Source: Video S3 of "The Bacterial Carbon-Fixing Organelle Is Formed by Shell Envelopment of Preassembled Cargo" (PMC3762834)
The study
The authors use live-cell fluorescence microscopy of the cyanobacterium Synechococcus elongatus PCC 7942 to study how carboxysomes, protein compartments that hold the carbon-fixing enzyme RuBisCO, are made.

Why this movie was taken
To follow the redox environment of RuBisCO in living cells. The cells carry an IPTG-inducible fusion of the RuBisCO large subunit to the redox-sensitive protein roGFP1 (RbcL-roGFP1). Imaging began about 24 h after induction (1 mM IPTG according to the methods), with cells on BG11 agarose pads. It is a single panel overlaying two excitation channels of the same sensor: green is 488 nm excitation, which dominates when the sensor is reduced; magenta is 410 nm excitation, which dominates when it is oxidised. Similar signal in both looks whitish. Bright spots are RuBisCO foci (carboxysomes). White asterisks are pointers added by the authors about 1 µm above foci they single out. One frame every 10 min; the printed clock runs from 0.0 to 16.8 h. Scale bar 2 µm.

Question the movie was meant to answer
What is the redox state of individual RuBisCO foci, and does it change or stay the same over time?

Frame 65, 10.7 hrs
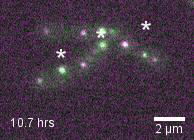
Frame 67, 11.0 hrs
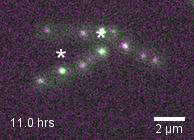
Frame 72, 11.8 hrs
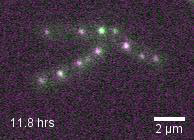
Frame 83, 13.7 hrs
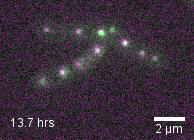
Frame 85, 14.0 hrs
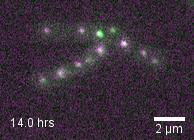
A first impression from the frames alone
An old, bright RuBisCO assembly stays open for 17 h and looks more strongly reduced late in the movie, unlike most foci. Seen: the compact focus is near-balanced to reduced around 3.7-6 h. Once the pointer no longer covers it (11.8 h onward) it is among the most strongly reduced foci in the field, and its satellite stays reduced too. Over the same hours five assemblies in the same field oxidise, and an oxidised focus sits about 1 µm away. Inference: this is a stalled procarboxysome whose sensor is relaxing further toward the cytosolic state. It might be too large to enclose, lack CcmN or shell protein, or still be fed newly made reduced RbcL-roGFP1. The satellite appears beside it and shares its fate, so both may carry the same defect, for example if the satellite came from it. The movie does not show such a split. A gradual loss of 410 nm signal could exaggerate the late trend.

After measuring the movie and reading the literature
One RuBisCO cluster stayed reduced for 17 hours
One of ten tracked RuBisCO clusters in a single 17-hour movie kept its redox sensor on the reduced side from start to end while five others ended up oxidised, but it did not become measurably more reduced late in the movie, and why it stayed reduced is untested.

What would decide this, shell protein imaged in the same focus and raw sensor ratios, cannot be tested here. What follows rests on one focus out of ten, in one compressed, display-scaled movie.

A carboxysome begins as an open RuBisCO seed, and the authors' sensor turns from green to magenta as the seed is sealed. The first reader picked an upper-row focus that seemed to stay open and to grow more reduced late.

The first half holds as a sensor reading. The focus keeps a 488/410 display ratio of 1.46-1.66 in every usable block of 16.8 h, beside oxidised foci at 0.6-0.95. While the author asterisk hides its core, the visible rim stays at 1.41-1.66, with a dip at frames 56-60 that could be asterisk bleed or real. Of the other nine foci, five end oxidised after a reduced phase, three are oxidised whenever measured, and only the satellite is also reduced at the end.

The second half is not supported. The ratio is flat overall (p 0.40). It does rise from 1.46 to 1.63 after frame 71, and rises against the haze, but flanking foci that never switch drift greenward as well, and relative to them it falls.

The simplest reading is an assembly late to seal or unable to. It has the ratio of seeds before closure and grew threefold before levelling off. Late rather than stalled is quite possible: another focus, lowA, waited about 10 h. 'Too large to enclose' is weak, since it is only modestly brighter than lowA before closure. A leaky shell is a real rival: the paper's bars carry shell and are reduced, and long-lived RuBisCO-rich foci in Video S2 carry CcmK4 signal, though saturation limits that. An aggregate of over-expressed fusion is also open.

The satellite is real: a one-sided shoulder appears at 4-6 h, about 0.5 um away, in both channels, and moves off. The larger focus shows no oxidised interval then. The paper says the newest carboxysome typically oxidises before the next appears, so this may be an exception, but it is one event and descent is not shown.

The source paper reports a spread of redox states, and shows without comment foci that stay mostly green for 6-7 h (Fig 4G) and an RbcL-rich focus throughout a kymograph (Fig 3I). The nearest later work, PMC12935002, describes large reduced procarboxysome-like foci beside oxidised carboxysomes in another species under high CO2. What is left as new is the 17-hour history of one focus and its reduced neighbour.

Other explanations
1) Shell present but leaky or incomplete (about 22%). FOR: bar carboxysomes carry CcmK4 yet are reduced (Fig S3); S2's long-lived RbcL-rich foci have CcmK4 signal. AGAINST: this focus is not a bar; S2 is saturated, may have colour leakage, and is another strain and dose.
2) Aggregate of over-expressed fusion (1 mM IPTG) (about 18%). FOR: toward one end of the upper cell's haze, widest and brightest green focus; dose 40x that for RbcL-GFP. AGAINST: a small satellite appears beside it and moves away; lowB, also near its cell's end, oxidised. Not excluded.
3) Display artefact (about 3% for the reduced state; the main explanation of the claimed late trend). FOR the trend: flanks drift greenward, green clips, haze drifts. AGAINST for the state: flanks 1-1.5 um away are magenta in the same frames; channel offset only 0.3-0.7 px.
4) New reduced sensor added to an otherwise closed focus (about 2%). AGAINST: growth levels off near 12 h while the ratio stays reduced for nearly 5 h.

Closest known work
Nearest opened: PMC12935002 (passages), roGFP2 in Synechococcus sp. PCC 7002. Same: large bright reduced procarboxysome-like foci, partly shelled, coexist with oxidised carboxysomes in 3% CO2 (bimodal), persisting <6 h after return to air. Differs: species, high CO2, no history of one identified focus with a satellite in the passages read.
PMC3762834 (source, opened): same strain and movie; reduced tail, reduced bars, some uncommented persistent green foci. Left as new: only the single-focus 17 h history in PCC 7942 and its reduced satellite.
PMC3425506 (not opened; listing): shell-gene mutants in PCC 7942, no redox in the opening seen.
Cameron 2013 and Hill 2020 were leads from memory and not reachable, so a prior report there is not excluded.

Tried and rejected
Late trend: raw ratio flat, flank-normalised falls, haze-normalised rises with the flanks; so not supported. First tracker lagged near frames 83-95 and was re-centred; a check also ended in a NaN error. Bar above 1 um: rejected by width. Green shoulder as colour misregistration: rejected, seen in both channels on one side only. lowB as a long-wait comparison: dropped, since its back-link jumps about 12 px between frames 40 and 45 and its early ratio is intermediate (1.12-1.38); lowA is used instead. S2 as a shell test: inconclusive because of saturation.

